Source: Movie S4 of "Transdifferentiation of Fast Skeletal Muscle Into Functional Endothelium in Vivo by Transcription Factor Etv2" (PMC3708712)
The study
The authors use a heat-shock promoter to switch on the transcription factor Etv2, fused to mCherry, in zebrafish embryos, and ask how cells of the trunk respond.

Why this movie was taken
It belongs to the chimera experiment. About 10 blastula cells from triple transgenic donors (mylpfa:mRFP, hsp70l:etv2-mCherry, kdrl:GFP) were transplanted into each unlabelled wild-type embryo, so only donor-derived cells can carry the fluorescent markers. The embryos for this experiment were heat shocked at 22 h post-fertilisation (heat shocks were 38.5 °C for 30 min) and followed for up to about 44 h afterwards. Red: mylpfa:mRFP, a fast muscle fibre reporter. Green: kdrl:GFP, a reporter for a VEGF receptor gene normally expressed in blood vessels. Grey appears to be transmitted light. Single panel of a living embryo, the region shown in Figure S11. The exact age when filmed, frame interval, playback speed and scale are not given.

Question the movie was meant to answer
What do the donor-derived labelled cells look like at this stage, and what, if anything, happens in and around them during the film?

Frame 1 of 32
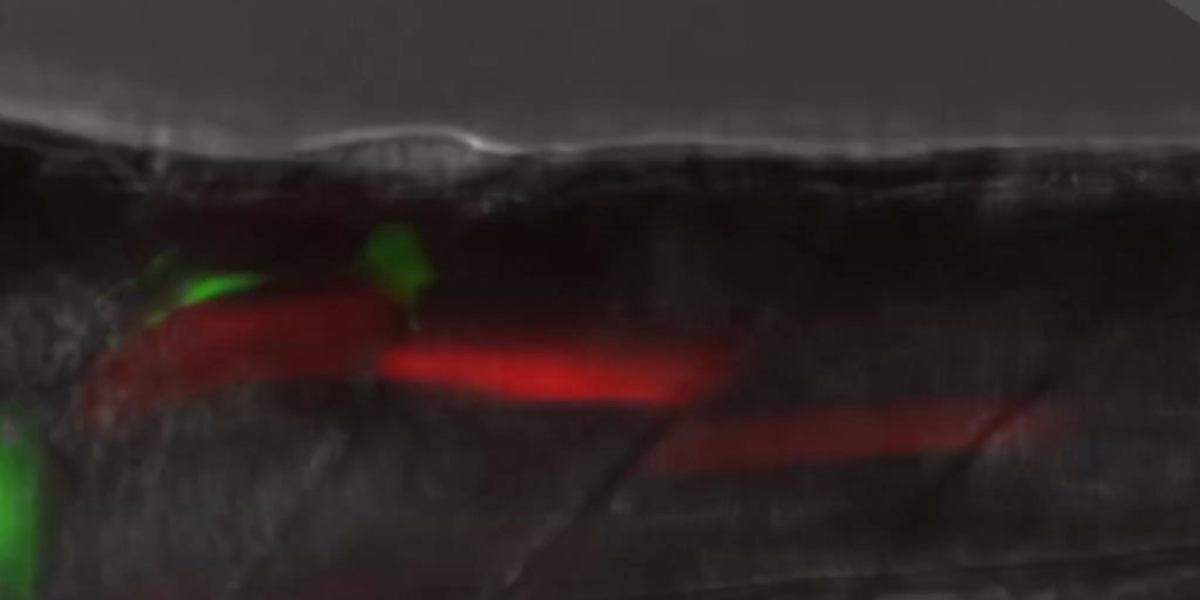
The trunk's fast muscle fibres are still present as differentiated cells, and separate donor-derived cells beside them have kdrl switched on. Normally, each segmental muscle block (myotome) contains long fibres anchored at its boundaries, while Etv2, an ETS transcription factor, drives endothelial and blood fate in other mesodermal cells. The experiment forces Etv2 on in donor cells only, surrounded by wild-type host tissue, and asks whether cells already committed to muscle can take up a vascular programme cell-autonomously.

Three donor fibres carry mylpfa:mRFP. They are elongated, and the two more clearly seen appear to end near the oblique myotome boundaries, as attached fibres would. Their unequal brightness could reflect reporter level, focal depth or loss of the muscle programme; one frame cannot say which. Etv2-mCherry might add to this signal, but its fibre-filling pattern fits mRFP better.

kdrl:GFP marks a slender cell along the edge of the dimmest-looking fibre, a compact, irregular cell near the junction between two fibres, and a bright structure at the field's edge. None clearly shows both markers. The GFP cells could be converted muscle cells that have lost mRFP, or donor cells that became endothelium by the normal route. Position alone cannot decide between these.

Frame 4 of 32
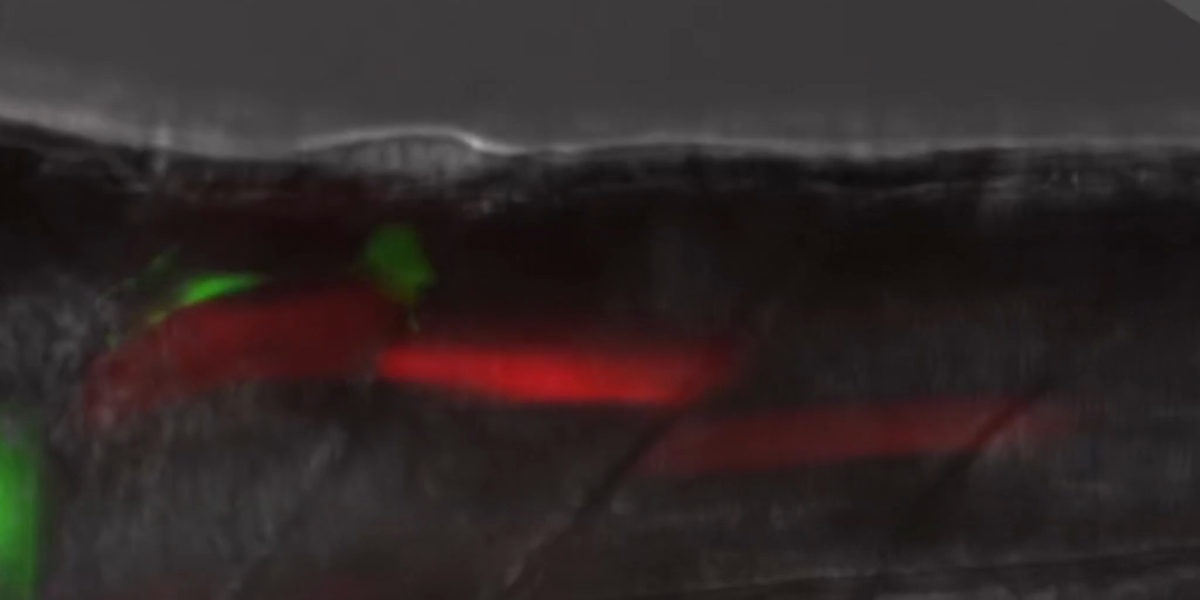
The donor cells look the same as at the start, but this says very little about them. The first three frames repeat one exposure, and frame 4 differs from it only slightly, so the steady mylpfa:mRFP fibres and kdrl:GFP cells amount to little more than a single look. Even a longer film might not show a fate change in the reporters, because GFP and mRFP are long-lived proteins that usually take hours to build up or fade. Whether fate change is under way or finished is therefore open. The fibres also do not twitch, but the embryo may be anaesthetised.

The compact GFP cell has a narrow extension pointing to the junction between the two fibres, a shape an endothelial-like cell could have. Its lower edge meets the end of the dimmer fibre with a slight mixing of signals. That could mean leftover mRFP in a converting cell, but overlap in depth explains it equally well.

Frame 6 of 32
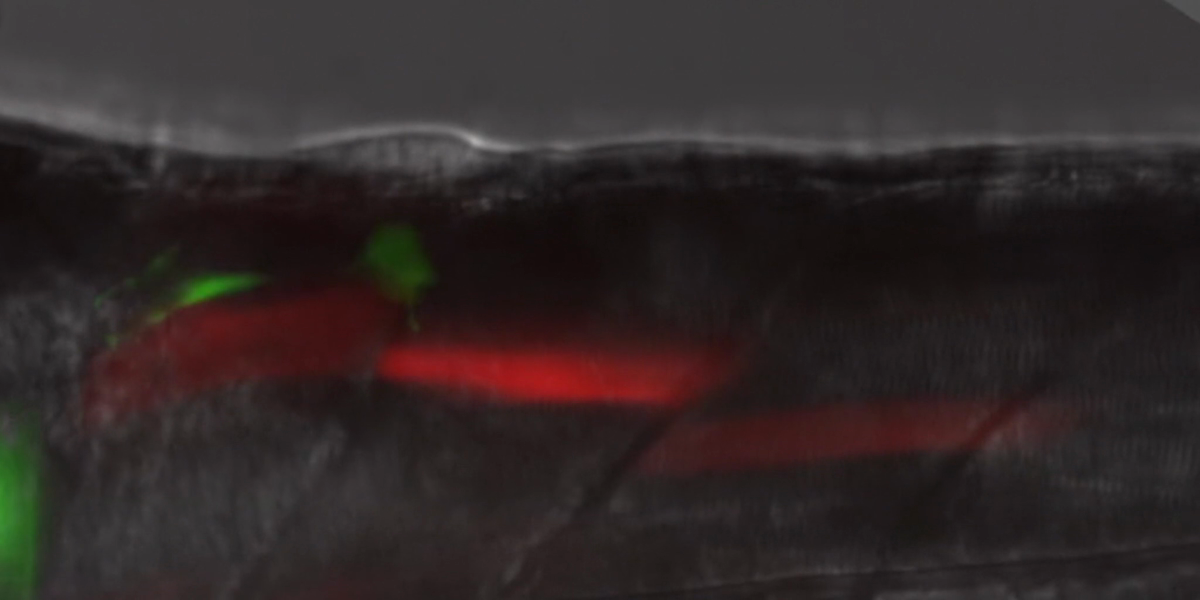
Something has begun to change along the vessel routes of the trunk, while the reporter cells look the same. Between frames 5 and 6 the transmitted-light grain rearranges along a narrow oblique strip running from the slender kdrl:GFP cell, past the end of the dimmer fibre, to the GFP structure at the field's edge. It also changes along the myotome boundary near the far end of the third fibre, where no donor GFP lies. Intersegmental vessels normally run in such places, so moving blood cells are a good candidate, although the whole embryo also shifts slightly at this moment.

Cross-striations of the host fibres become easier to see beside the third fibre, showing that this wild-type tissue has sarcomeres in register. Fine detail sharpens everywhere, even in empty medium, so this reflects image coding, not sarcomere assembly. The fluorescence does not follow the embryo's shift and may be a still overlay, in which case its steadiness says nothing about cell behaviour.

The slender GFP cell carries thin, partly beaded strands, one along the fibre margin and another angled away. They resemble endothelial processes, but fragments of a degenerating cell could look similar.

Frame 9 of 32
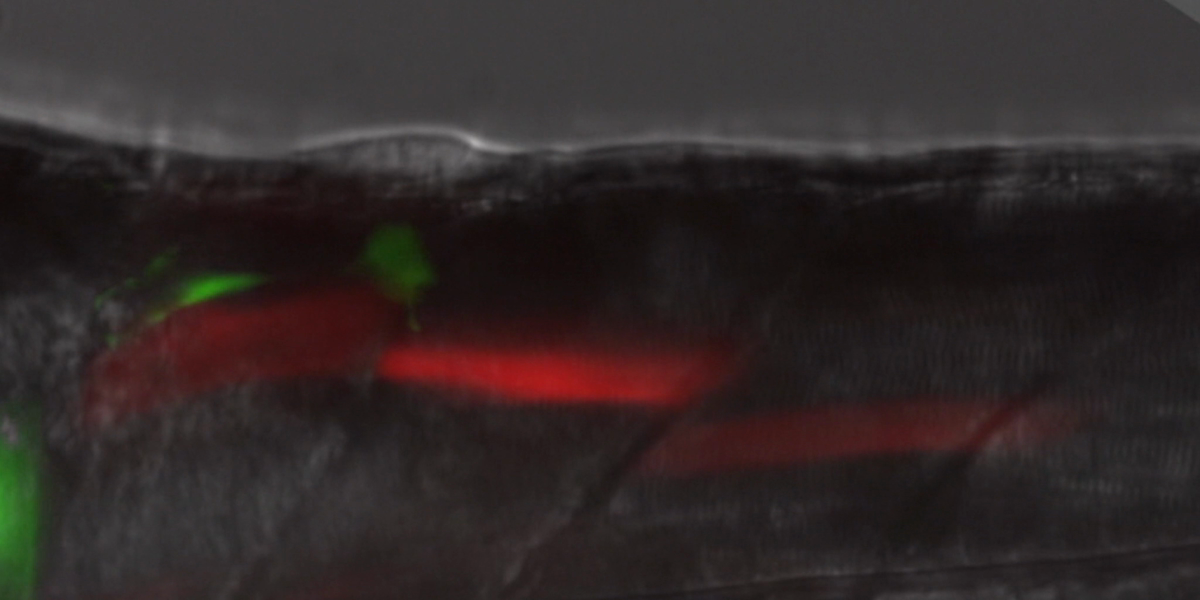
Blood cells are probably passing through a vessel that meets two of the kdrl:GFP structures. Pale bodies rearrange in the pocket between the slender cell's strands, along the oblique strip beyond the end of the dimmer fibre, and within the upper part of the GFP structure at the field's edge, where a bright pale speckle appears. These places form one line, as a vessel would, and the muscle on either side does not change.

A second narrow track changes at the same time, running obliquely from near the far end of the third fibre into the deeper trunk. It carries no donor label and follows the myotome boundary, so it is probably a host intersegmental vessel. Two confined tracks with still tissue between them are hard to explain by focus or whole-body movement.

The slender cell's strands flank its pocket on two sides and are plausible vessel walls. The direction of flow cannot be read, because the bodies change too much between exposures to follow. The reporter signals are unchanged, but a still overlay would also look like this.

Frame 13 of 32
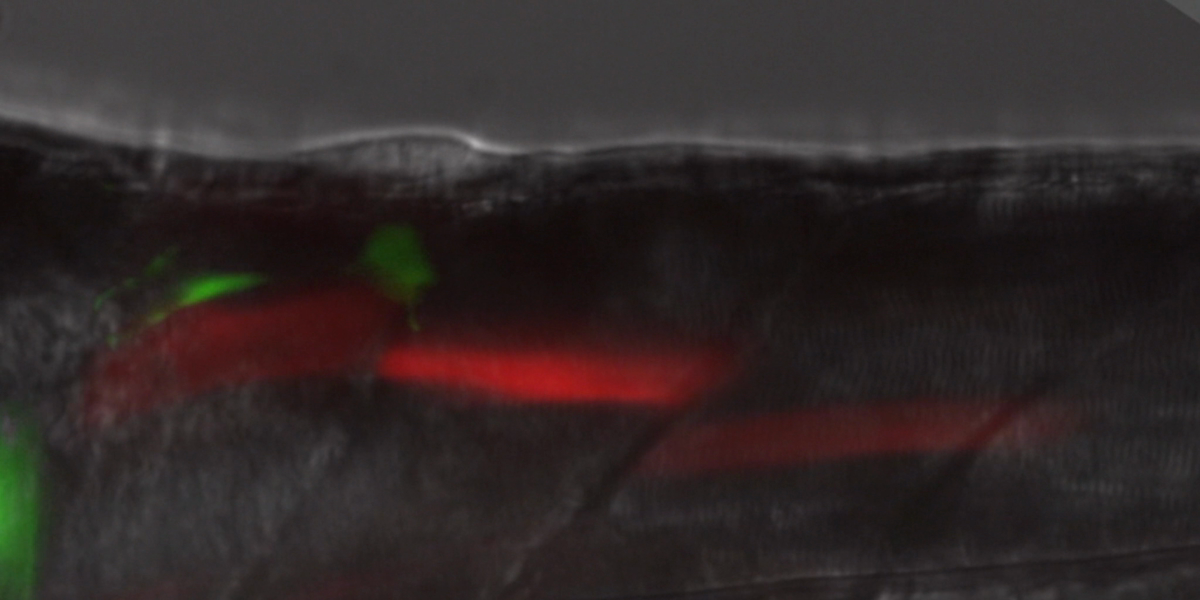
The vessel beside the slender kdrl:GFP cell keeps exchanging its contents. A pale body fills the pocket between the strands at frames 9 and 10, is gone at 11 and 12, and a body of different shape sits there at 13. The pale speckle in the GFP structure at the field's edge dims over the same steps, and the strip joining the two places changes each time. This is what blood cells passing through a narrow tube look like when sampled at intervals longer than their transit.

The probable host vessel along the far myotome boundary changes too, whereas striated muscle and the tissue below the dimmer fibre stay as they were. That separates the activity from a focus shift or a pulse-driven tug on the whole trunk. The paired, curved strands are then best read as part of the vessel's wall, which makes a degenerating cell less likely.

No single body can be followed from one end to the other, so flow is inferred from repeated replacement. It would not by itself show that this endothelial-like cell came from muscle.

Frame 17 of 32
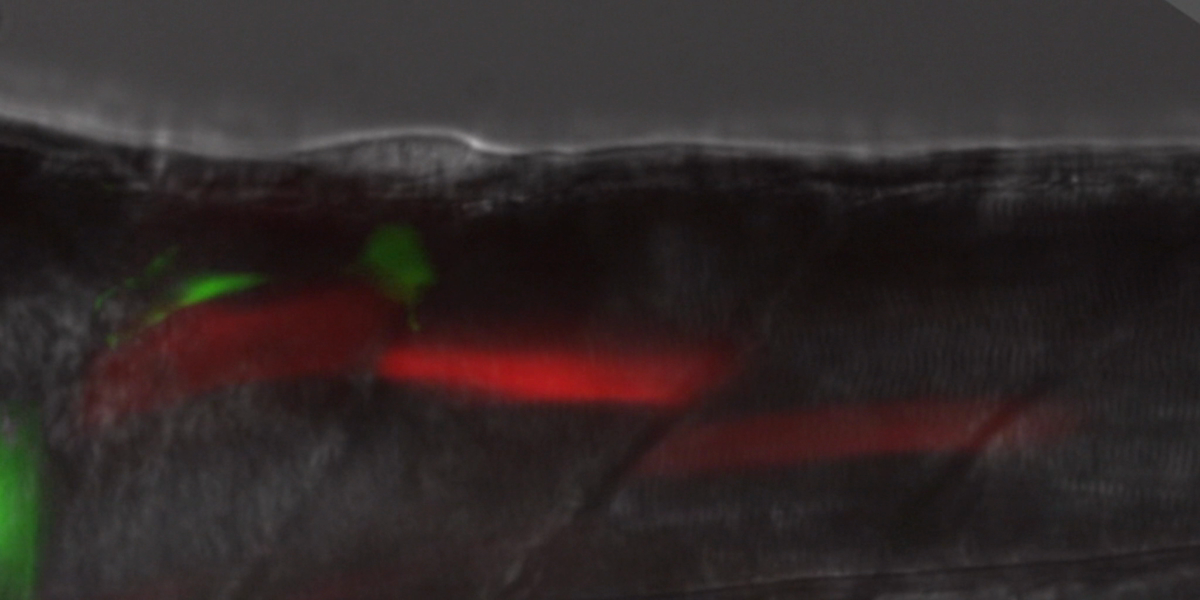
Blood cells probably continue to move through the vessel beside the slender kdrl:GFP cell. The pale body in its pocket at frames 13 to 15 is replaced by a differently shaped one at 16 and 17, and the strip leading toward the GFP structure at the field's edge rearranges at the same step. The body looks fixed between these steps only because each exposure is repeated for two or three frames. It should not be read as a cell held up in the lumen.

The probable host vessel along the far myotome boundary changes at the same step, down to where it crosses the thin line deeper in the trunk, and the striated muscle around it does not. The donor-lined route thus behaves like an ordinary intersegmental vessel in the same embryo, which suggests it is open and connected.

The fluorescence cannot show whether the strands widen or narrow, because it appears to be a single still image. Whether this endothelial-like cell came from muscle remains unsettled.

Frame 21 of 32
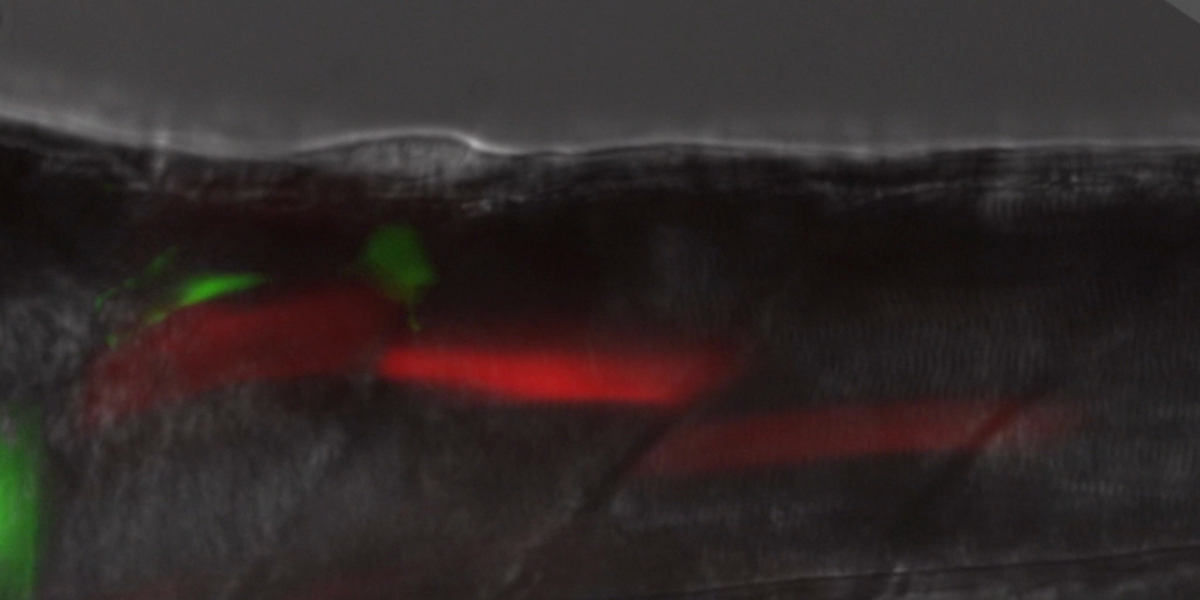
Both vessels still show moving contents. The pocket between the slender kdrl:GFP cell's strands and the strip beyond it change at frame 18 and again at 21, when grainy material spreads across the pocket. The change no longer reaches as clearly to the GFP structure at the field's edge. The pocket's contents are replaced between exposures, so a resident cell or fixed texture fits poorly, and blood cells remain the best reading.

In the probable host vessel, a bright pale mark appears at frame 21 where the vessel route meets the thin line deeper in the trunk. It lies within the narrow track that has been changing since frame 6, so it is probably a blood cell, or a small group of them, in that vessel. It is in unlabelled tissue and says nothing about donor cell fate, but it supports the idea that the embryo's circulation was reaching the trunk vessels during filming.

The mylpfa:mRFP fibres and kdrl:GFP cells are unchanged in a fluorescence image that seems not to have been refreshed, so this is no evidence against slow conversion.

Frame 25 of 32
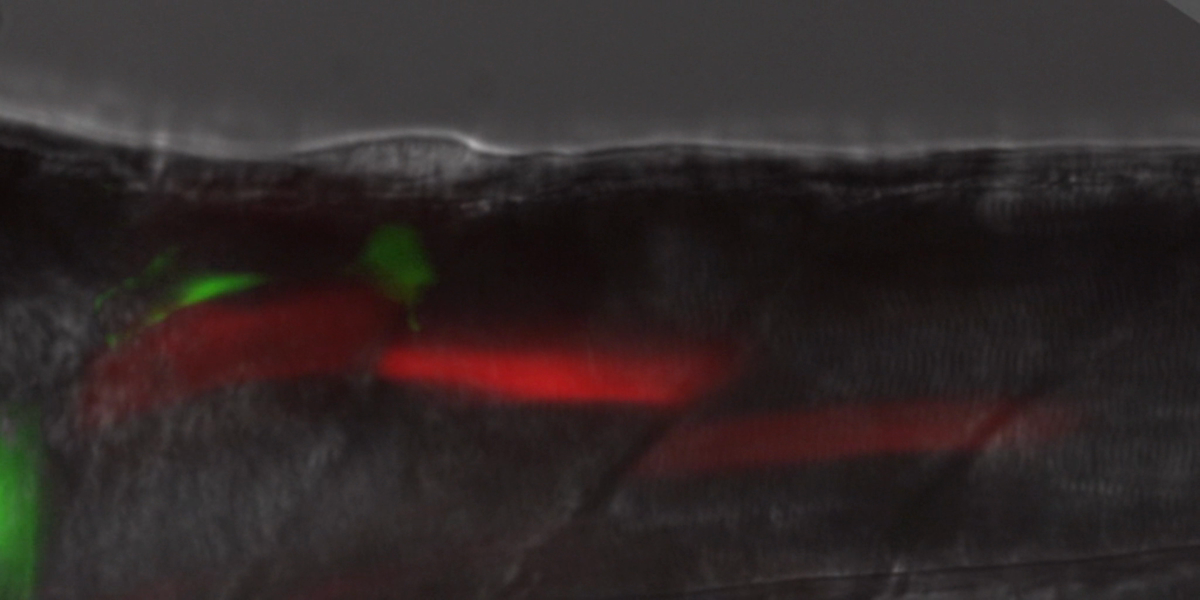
Movement in the vessels falls away. At frame 23 the pocket between the slender kdrl:GFP cell's strands still changes clearly, but the strip beyond it is now still, and the host vessel along the far myotome boundary changes only weakly. By frame 25 the pocket shows a faint shift and both vessel routes otherwise match the quiet muscle around them. The bright mark in the host vessel, where it meets the thin line deeper in the trunk, stays in place instead of being swept on.

The two vessels quieten together, which suggests a shared cause, such as a slower or weaker heartbeat under anaesthesia or mounting. This is a guess, since the heart is not in view and a run of exposures without passing cells could look similar. Shared timing fits a donor-lined vessel connected to the host circulation.

The pocket's grainy material may now be blood cells that are held up and only rock slightly. No kdrl:GFP appears within the mylpfa:mRFP fibres, but the still fluorescence could not show it if it did.

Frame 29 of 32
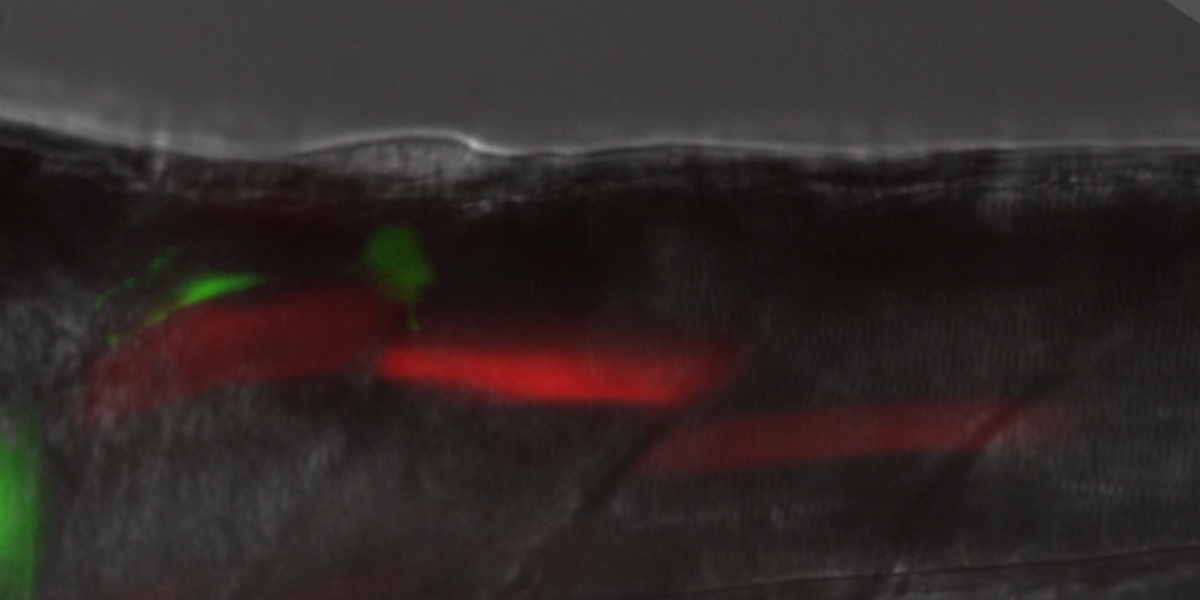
Both vessel routes are now almost still. Only the pocket between the slender kdrl:GFP cell's strands changes, slightly, at frame 28, while the strip beyond it and the host vessel along the far myotome boundary are as quiet as muscle. The bright mark in the host vessel has not moved. A few blood cells rocking in a slowed circulation would explain this, although slack flow cannot be told from cells simply not passing. The faint flicker in muscle above the brightest fibre is image noise, and it does not count against the earlier movement, which was several times stronger and confined to the vessel routes.

The presence of intact, kdrl-negative donor fibres is itself informative, even in one fluorescence snapshot. If they carried and induced the etv2 transgene as designed, the heat shock did not turn every donor muscle cell vascular by this stage. Some may have expressed too little Etv2, or been too mature to respond, but that is a guess.

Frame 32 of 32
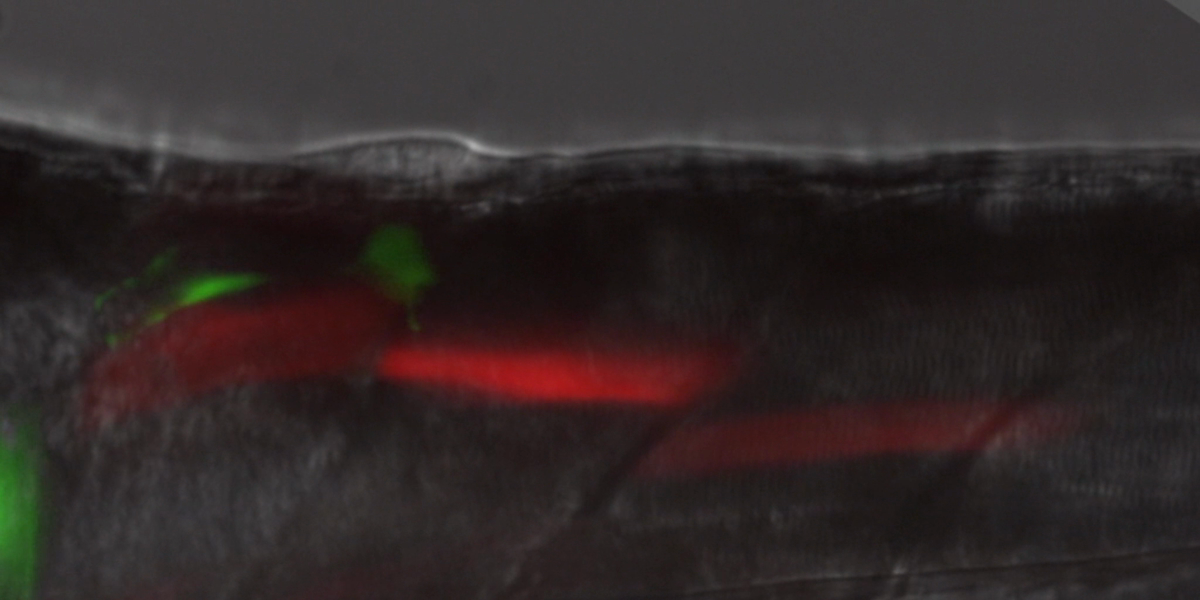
The circulation is nearly still as the film ends. The pocket between the slender kdrl:GFP cell's strands holds small pale grains that shift only a little at frame 30, and neither the strip beyond it nor the host vessel changes beyond background. The bright mark in the host vessel is still in place, so blood cells have probably stopped or slowed in both.

Overall, earlier exposures showed pale bodies being replaced along a route that passes between the slender donor cell's strands and reaches the GFP structure at the field's edge. The stretch between them is unlabelled, so host endothelium probably forms part of this wall, giving a mixed donor and host vessel that carried blood. Flow direction and speed could not be read, and no body was followed end to end.

The mylpfa:mRFP fibres and separate kdrl:GFP cells appear in what seems to be one still fluorescence image, so no fate change could have been seen. A muscle origin for the GFP cells is compatible with Etv2-driven conversion, but would need lineage tracking or cells carrying both markers.

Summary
In normal embryos, Etv2 drives vascular fate in mesoderm, while the myotome builds striated fast fibres anchored at its boundaries. Here a few donor cells carrying inducible Etv2 sit within wild-type muscle. Three donor fibres show mylpfa:mRFP without detectable kdrl. Separate donor cells show kdrl:GFP: a slender cell with thin strands beside one fibre, a compact cell near a fibre junction, and a bright structure at the field's edge. The fluorescence does not follow small shifts of the embryo and is probably one still image, so the film cannot report donor movement or fate change.

The live event is in transmitted light. From frame 6 to 21, pale bodies are replaced again and again along one oblique strip that passes between the slender cell's strands and reaches the GFP structure at the field's edge. A second, unlabelled track along the far myotome boundary behaves the same way. Surrounding muscle is quiet. This is probably blood flow in a donor-lined vessel and in a host intersegmental vessel. Both fall nearly still between frames 22 and 25. The film holds about 13 exposures, each repeated for two or three frames; real times are unknown.

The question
The movie largely answers this. Donor-derived cells include elongated mylpfa:mRFP fibres and separate kdrl:GFP cells, one with vessel-like strands. What happens around them is most probably circulation: unlabelled blood cells move through a vessel partly lined by donor GFP cells (frames 6–21, best at 9–18), so these cells appear to have joined a working vessel. The evidence is repeated replacement of bodies, several times stronger than any change in nearby muscle. No body is followed end to end, and direction and speed cannot be read. The film does not show that the GFP cells came from muscle. A companion movie from the same study shows a single muscle fibre becoming kdrl:GFP-positive and changing shape, and a later paper cites heat-shock etv2 as converting differentiated muscle to endothelium [PMC7271194].

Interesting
1. The donor-lined vessel and the host vessel quieten together after frame 22, while a bright mark in the host vessel, present from frame 21, stays in place. Shared timing suggests one connected circulation that slowed, perhaps through the heartbeat. Confidence is low to moderate, with only four later exposures. Fast imaging of the heart and both vessels, with labelled host blood cells, would test this.

2. GFP marks both ends of the active strip, but the stretch between is unlabelled. Host endothelium probably completes the wall, making the vessel a mosaic. Confidence is moderate. A host vessel reporter in another colour, with injected dextran, would show who lines the lumen and whether it is continuous.

3. Intact donor fibres without detectable kdrl lie beside kdrl-positive donor cells. They may have made too little Etv2 or matured too far; a review describes muscle responding only in a limited developmental window [PMC10019431]. The cause here is a guess. Measuring Etv2 in each fibre after heat shock, then following the same fibres, would separate these.

